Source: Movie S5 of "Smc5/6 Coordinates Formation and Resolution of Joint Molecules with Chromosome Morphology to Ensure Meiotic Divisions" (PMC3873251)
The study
The authors deplete subunits of Smc5/6, a chromosome-organising complex related to cohesin, in meiotic Saccharomyces cerevisiae (SK1 strains), and test what it does in recombination, cohesin behaviour and chromosome segregation.

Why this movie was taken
It is the wild-type reference (strain Y2572) for matching films of depleted cells. Rec8, the meiotic cohesin subunit, is tagged with GFP (green). Two proteins share the magenta channel: Cnm67-mCherry, a spindle pole body component used to assess spindle length, and Pds1-tdTomato (securin), used to stage anaphase I. Single panel. Cells spent 6-8 h in sporulation medium, then were imaged live at 30°C in a microfluidic plate. The methods give 6-7 z-planes 1 µm apart, deconvolved and shown as maximum projections, taken every 5 min for the first 90 min and less often afterwards. The exact times of the frames in this file are not stated; no clock or scale bar is seen in the first and last frames.

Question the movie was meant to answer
How do the amount and location of Rec8 change over time in a wild-type cell, relative to Pds1 and the spindle poles?

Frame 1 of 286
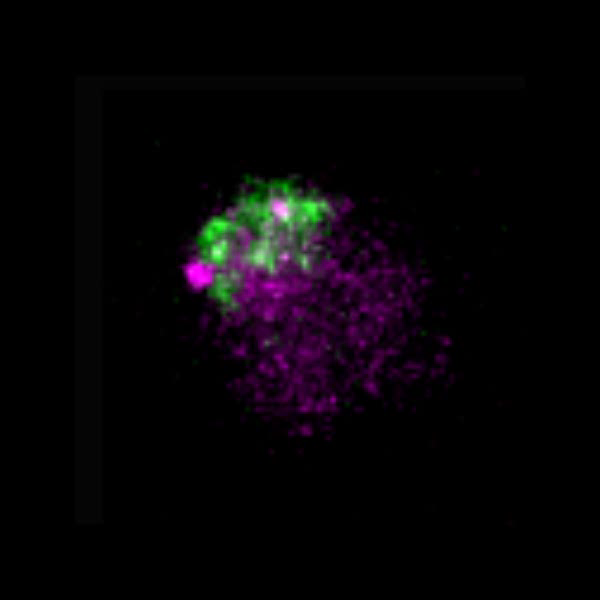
This is a single diploid budding yeast cell in meiosis, its sister chromatids tied together by cohesin built around Rec8. In yeast meiosis generally, crossovers plus cohesin on the chromosome arms hold homologues together on the first spindle. Securin (Pds1) restrains separase until the APC/C destroys it; separase then cuts arm Rec8, so homologues part, while shugoshin-PP2A protects Rec8 near centromeres until meiosis II. Mitosis here is closed, as is meiosis, so the spindle forms inside an intact nucleus between poles embedded in its envelope. The movie asks when and where Rec8 is lost relative to Pds1 loss and pole separation, as a reference for Smc5/6-depleted cells.

At present Rec8 is abundant and fills an off-centre nucleus in uneven, partly thread-like patches, as expected if cohesin still lines whole chromosomes and arm cleavage has not begun. A strong Cnm67 focus marks a spindle pole body at the nuclear edge. A second, weaker focus overlaps Rec8 and is probably the other pole, which would put the cell around prometaphase or metaphase I; if it is instead a Pds1 concentration, late prophase remains possible. Pds1 probably contributes to the paler overlap in the nucleus, but the weak signal throughout the cytoplasm could be Pds1 or autofluorescence, because both tags share a channel.

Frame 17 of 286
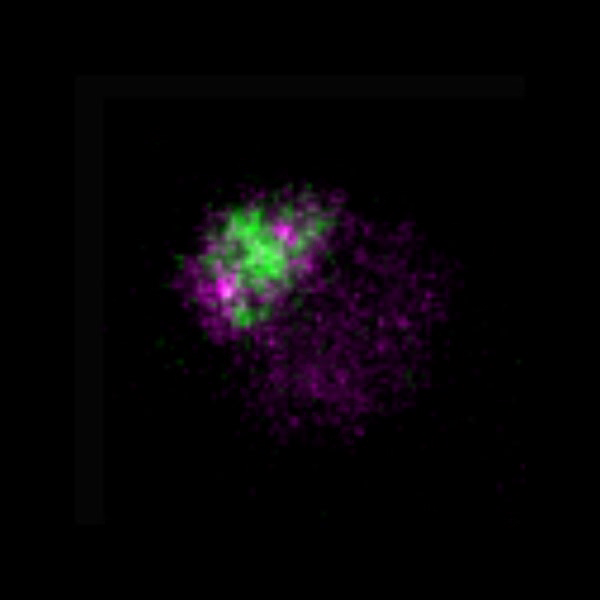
The cell keeps the bipolar meiosis I spindle it already seemed to have, and its chromosomes are being drawn in between the poles. Two Cnm67 foci of similar strength now flank the brightest Rec8, as two foci did before, and their projected spacing is about a fifth smaller. The second focus seen earlier was therefore probably a spindle pole and not a Pds1 concentration. The shorter spacing and the fading of the stronger focus may only reflect a tilted spindle or a change in focus. Prometaphase to metaphase I fits best.

Rec8 has lost its thread-like patches and gathered into a slightly more compact mass without losing total signal, probably as homologues remaining linked after prophase are pulled together by microtubules. Diffuse signal in the shared channel now stands out about twofold over the cytoplasm, up from about 1.4-fold. The cytoplasmic haze fell while the nuclear signal held, so Pds1 has probably accumulated in the nucleus, although a falling background could also raise the contrast. With securin present, separase should still be restrained, and Rec8 remains abundant with no sign of anaphase I.

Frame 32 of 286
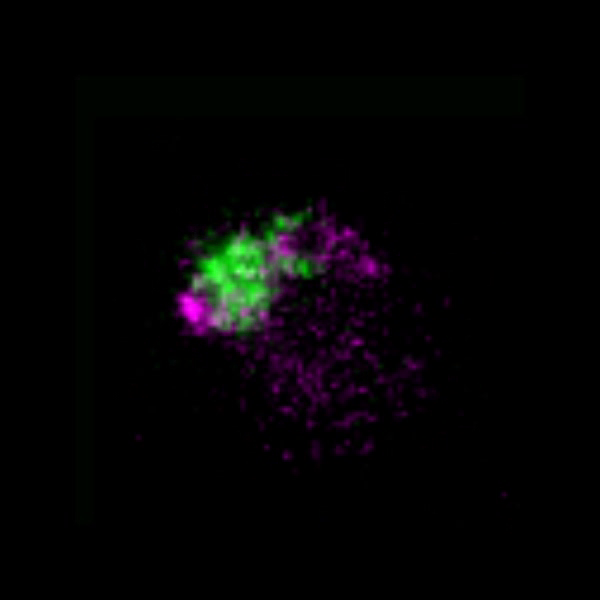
The nucleus has probably stretched, but the cell is still in metaphase I. One Cnm67 focus now stands strong and clear at the outer edge of the Rec8 mass. The opposite pole is uncertain: it could be the weak patch where Rec8 thins out, which would give a spindle about as long as at the start, or the fainter spot farther along, which would mean a much longer one. Depth probably decides how bright each pole looks.

Rec8 is as abundant as before and sits in one main mass, with a thinner extension away from the bright pole, so most arm cohesin has probably not been cleaved. The extension could be chromosomes pulled or carried into a stretched nucleus. Diffuse shared-channel signal persists beyond the extension, perhaps as Pds1 in a chromosome-poor nuclear lobe. The signal around Rec8 has thinned, but the cytoplasm has dimmed by about as much, so the nuclear excess is unchanged. Securin is therefore probably still in place and separase still restrained.

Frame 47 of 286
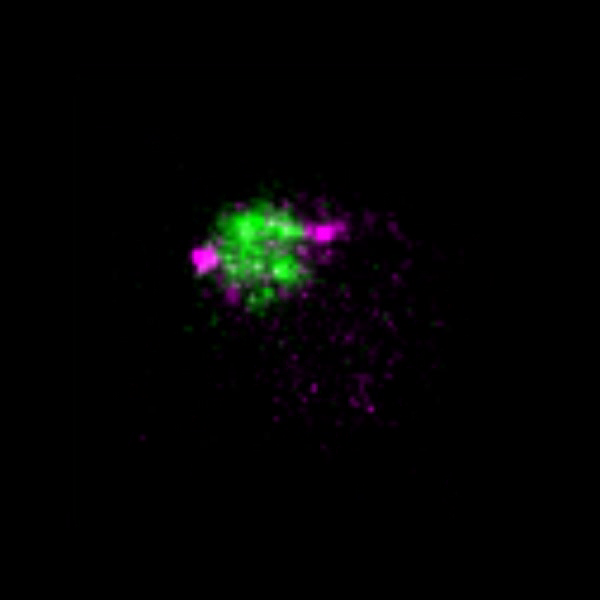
The cell now has a clearly bipolar meiosis I spindle, with two strong Cnm67 foci on opposite sides of the Rec8 mass. Rec8 is still as abundant as at the start and forms one broad, patchy mass between the poles, its most compact so far, so homologues are probably still linked and under tension, with most arm cohesin uncut. The second pole lies near where Rec8 thinned out before, so the fainter, more distant spot was probably not a pole. The earlier Rec8 extension is gone, which suggests shifting or rotating chromosomes rather than the start of segregation.

The diffuse shared-channel signal has fallen around and beyond Rec8, while the Cnm67 foci remain bright. The cytoplasmic haze has dimmed by nearly the same amount, so the nuclear excess attributed to Pds1 is almost unchanged and stands out more than fivefold. Bleaching or a lower background explains this better than securin destruction, and separase is probably still restrained. Metaphase I fits best.

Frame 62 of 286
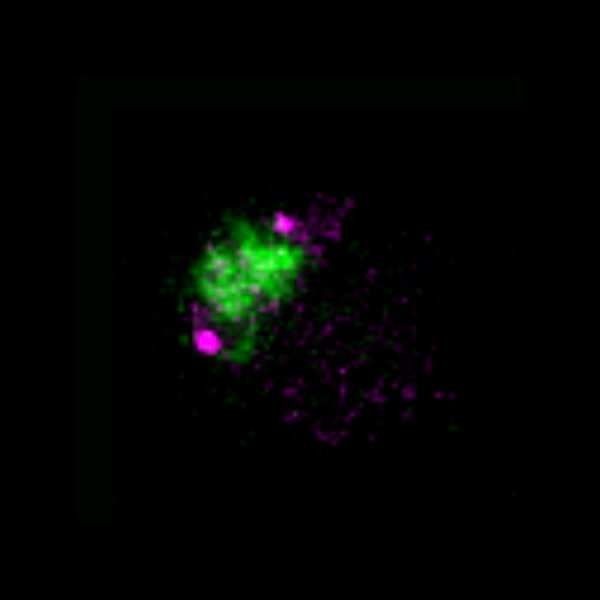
The cell still holds its homologues on the meiosis I spindle, but the spindle has swung by roughly 45° within the cell. The two Cnm67 foci have changed orientation, yet still flank a centred Rec8 mass, so the nucleus and spindle probably turned together. Cytoplasmic microtubules pulling on the poles could do this, although the motor is not visible here. Pole spacing is only about 15% greater in projection, which a change in tilt could explain, so this is not anaphase elongation.

Rec8 remains undivided and as abundant as before, suggesting that most arm cohesin is uncut. A fainter Rec8 extension has appeared beside the brighter pole, perhaps chromosomes displaced from the main mass; a similar one came and went before, so I would not read it as segregation. Shared-channel signal persists as pale spots within Rec8 and a weak patch beyond the dimmer pole, probably residual Pds1. Its excess over the cytoplasm has fallen by roughly a third while the cytoplasm held steady, so APC/C-driven Pds1 destruction may now be starting. A single dim image cannot settle that, and metaphase I still fits best.

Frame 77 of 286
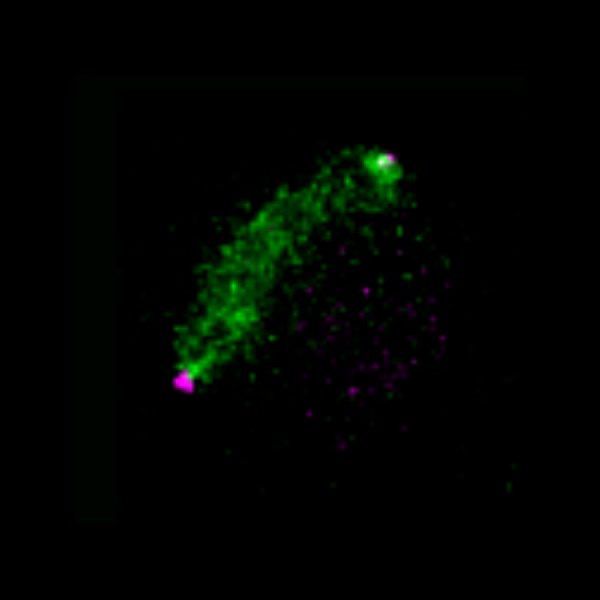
The cell has entered anaphase I: separase has probably been freed and has cut enough arm Rec8 for homologues to part. The Cnm67-marked poles are now about twice as far apart in projection, too far for the tilt changes considered earlier, and the diffuse shared-channel signal around Rec8 is gone. Cnm67 still shines at both poles, strongly at one, which argues against bleaching alone, so APC/C-driven Pds1 destruction fits, and the nuclear signal seen before was probably Pds1.

The compact Rec8 mass has become a curved band between the poles, with a bright cluster at one pole and a smaller concentration at the other. The band looks dim mainly because Rec8 is spread over a longer nucleus: its summed signal is about the same as before. Securin loss and the first elongation therefore come before the bulk loss of Rec8-GFP, although cutting itself is not seen. The clusters are probably centromeric Rec8 protected by shugoshin-PP2A and carried poleward with sister pairs. The band probably fills the stretched, still-closed nucleus; it could be cleaved Rec8-GFP fragments awaiting degradation, or uncut cohesin on trailing arms.

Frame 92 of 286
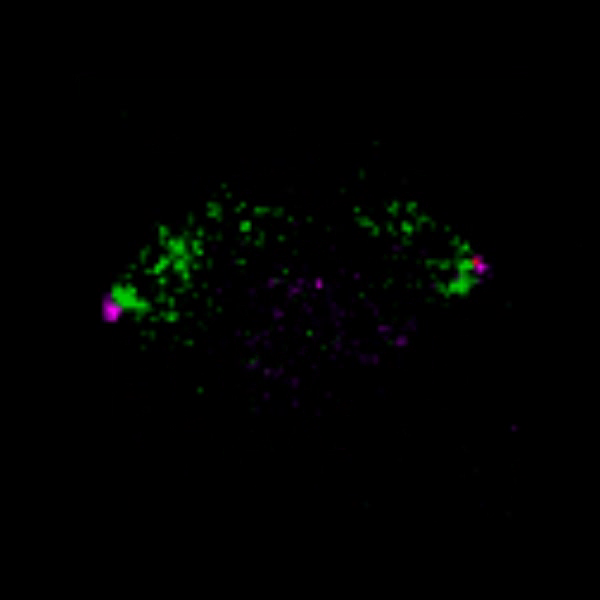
The cell has progressed to late anaphase I: its homologue sets are now well apart, and most Rec8 between them has gone. The spindle has lengthened by about a further quarter in projection while swinging within the cell, less than in the previous interval, so elongation may be nearing its limit.

Rec8 now forms a compact cluster just inside each Cnm67 pole, with scattered patches behind each and a nearly empty middle. Selective survival beside the poles strengthens the reading that centromeric Rec8 is protected by shugoshin-PP2A, keeping sister centromeres joined for meiosis II. The lost band was probably cleaved arm Rec8-GFP being degraded by the proteasome; the remaining patches may be leftover fragments or uncut cohesin on lagging arms. Changed display contrast could exaggerate the clusters, but not their position at both poles.

Diffuse shared-channel signal has not returned around Rec8, so Pds1 probably remains low and separase active.

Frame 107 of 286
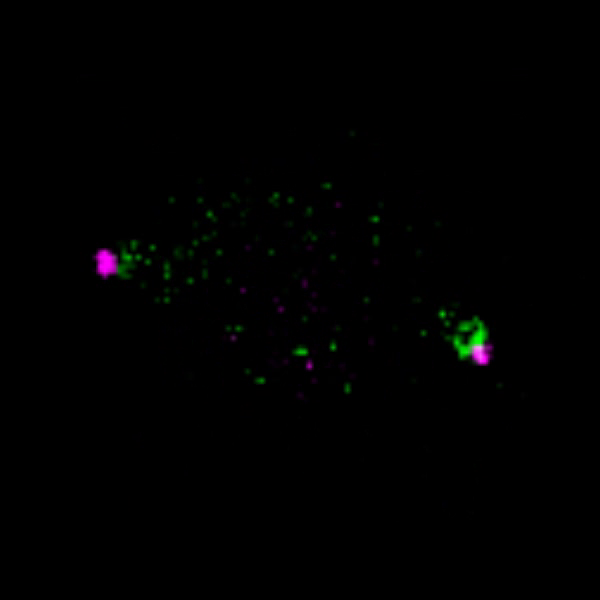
The cell has nearly completed clearance of the Rec8 behind the poles, leaving cohesin mainly beside the spindle poles at the end of anaphase I. The patches that trailed each pole have shrunk to sparse specks near background, as expected if cleaved arm Rec8-GFP has been degraded. The Cnm67 poles have swung about 20° but are hardly farther apart, so spindle elongation has probably reached its limit, perhaps set by the cell's length.

Rec8 persists as a bright, ring-like cluster at one pole, probably shugoshin-PP2A-protected centromeres gathered around the pole. The cluster at the other pole is much weaker although its Cnm67 focus is bright. Both poles probably share one stretched nucleus and the same separase, so a real difference in cleavage would be surprising; uneven depth sampling may contribute. Both Cnm67 foci look larger, which could reflect pole duplication for meiosis II, but focus could also explain it. No nuclear Pds1 signal has returned, but this says little: Pds1-tdTomato is not seen in meiosis II yeast cells, presumably because the fluorophore matures slowly (PMC5266553). The poles, still single and far apart, are the better evidence that meiosis II has not begun.

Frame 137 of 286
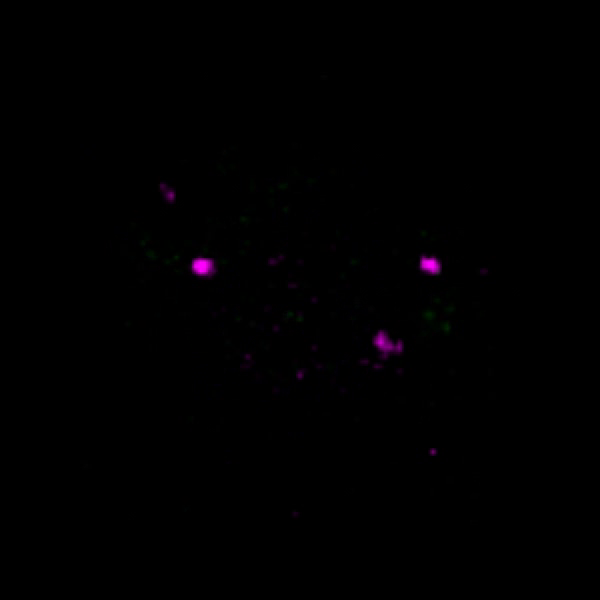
The cell has left anaphase I and entered meiosis II: each meiosis I pole has apparently split to set up two separate spindles. First the two poles moved toward each other, losing about an eighth of their separation, as expected when the anaphase I spindle breaks down and no longer pushes them apart. Now two pairs of Cnm67 foci sit still closer together, with a strong and a moderate focus in one pair, and a strong focus and a weak one that is less certain to be a pole in the other. This supports the earlier suggestion that the enlarged foci were duplicating. Both pairs are spaced more closely than the poles of the metaphase I spindle just before anaphase, so short spindles before anaphase II fit best. Uneven brightness probably reflects depth rather than unequal poles.

Rec8 fell to a few faint patches beside the two poles before four foci were visible. Cnm67 dimmed at the same time but then recovered, so an imaging change alone is unlikely, although display scaling could exaggerate the loss. The faint Rec8 pattern now showing is left over in the recording from before the poles moved, so it cannot place the remaining cohesin; Rec8 is simply not detectable anew. No Pds1 signal is expected from this slowly maturing tag in meiosis II (PMC5266553), so securin cannot be staged here.

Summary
Rec8 cohesin holds sister chromatids together and, with crossovers, keeps homologues linked. Known from other work: securin (Pds1) restrains separase until the APC/C destroys it; arm Rec8 is then cut, while shugoshin-PP2A protects centromeric Rec8 until meiosis II. The file gives no times, so I use frame numbers; each recorded image is held for about 15 frames, making 19 time points.

- Frame 1: Two Cnm67 poles were probably already apart, with patchy, partly thread-like Rec8: prometaphase or metaphase I.
- Frames 17-62: Rec8 compacted between the poles without losing total signal. The spindle then swung by about 45°, as the nuclear signal attributed to Pds1 fell by roughly a third.
- Frame 77: Pole spacing had about doubled and the Pds1 signal was gone: anaphase I. Rec8 had spread into a band with polar clusters, its total unchanged.
- Frames 92-107: Total Rec8 halved twice, leaving clusters beside the poles, and elongation slowed.
- Frames 122-152: The poles moved back together and split into two close pairs, marking meiosis II, with only faint Rec8.
- Frames 167-182: Both pairs roughly doubled their spacing, probably anaphase II. Four Cnm67 foci remain to the end; spores are not labelled.

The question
The movie answers the question in large part. Rec8 stays abundant until the poles separate. The putative Pds1 signal disappears and the spindle doubles in one step (62 to 77) with total Rec8 unchanged, and bulk Rec8 falls only in the next steps. The order is therefore securin loss and first elongation, then bulk Rec8-GFP loss; which of the first two leads is unresolved, apart from a hint that Pds1 starts falling by frame 62. In the Nse4-depleted film Pds1 is likewise lost before Rec8 falls. Rec8 persists mainly beside both poles from frame 92, clear evidence for selective retention.

Faint Rec8 still lies beside each pole pair at frame 152, and is more diffuse, then gone, at 167-182. This fits final loss at anaphase II, but the signal is near background and display scaling seems to change between images. The faint Rec8 pattern at frame 137 is left over from the previous image. Pds1-tdTomato is not seen in meiosis II (PMC5266553), so this movie cannot order securin and Rec8 loss there. Absolute timing stays open.

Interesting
1. Rec8-GFP outlasts the start of separation. At frame 77 homologues were parting, yet total Rec8 matched metaphase. Cleaved fragments may await degradation in the nucleus, or uncut arm cohesin may trail. Moderate confidence, from one cell with uncertain display scaling. Test with non-cleavable Rec8 and a separase biosensor at shorter intervals.

2. Centromeric Rec8 dims early. It fell to faint patches between frames 107 and 122, before four poles were visible. In other wild-type imaging, centromeric Rec8 disappears about 47 min after arm loss (PMC8013787). Protection may be partial, or little Rec8 may suffice to hold sisters. Low confidence: bleaching or display scaling could contribute. Test with calibrated Rec8-GFP and a centromere marker.

3. The spindle keeps reorienting. It swung by about 45° between frames 47 and 62 without clear elongation, and by about 40° again during anaphase. Cytoplasmic microtubules may be pulling on the poles, and reorientation could help the elongating spindle fit the cell. Moderate confidence in the swings, low in the cause. Test with labelled tubulin, dynein or Kar9 mutants, and a fixed cell-outline marker.

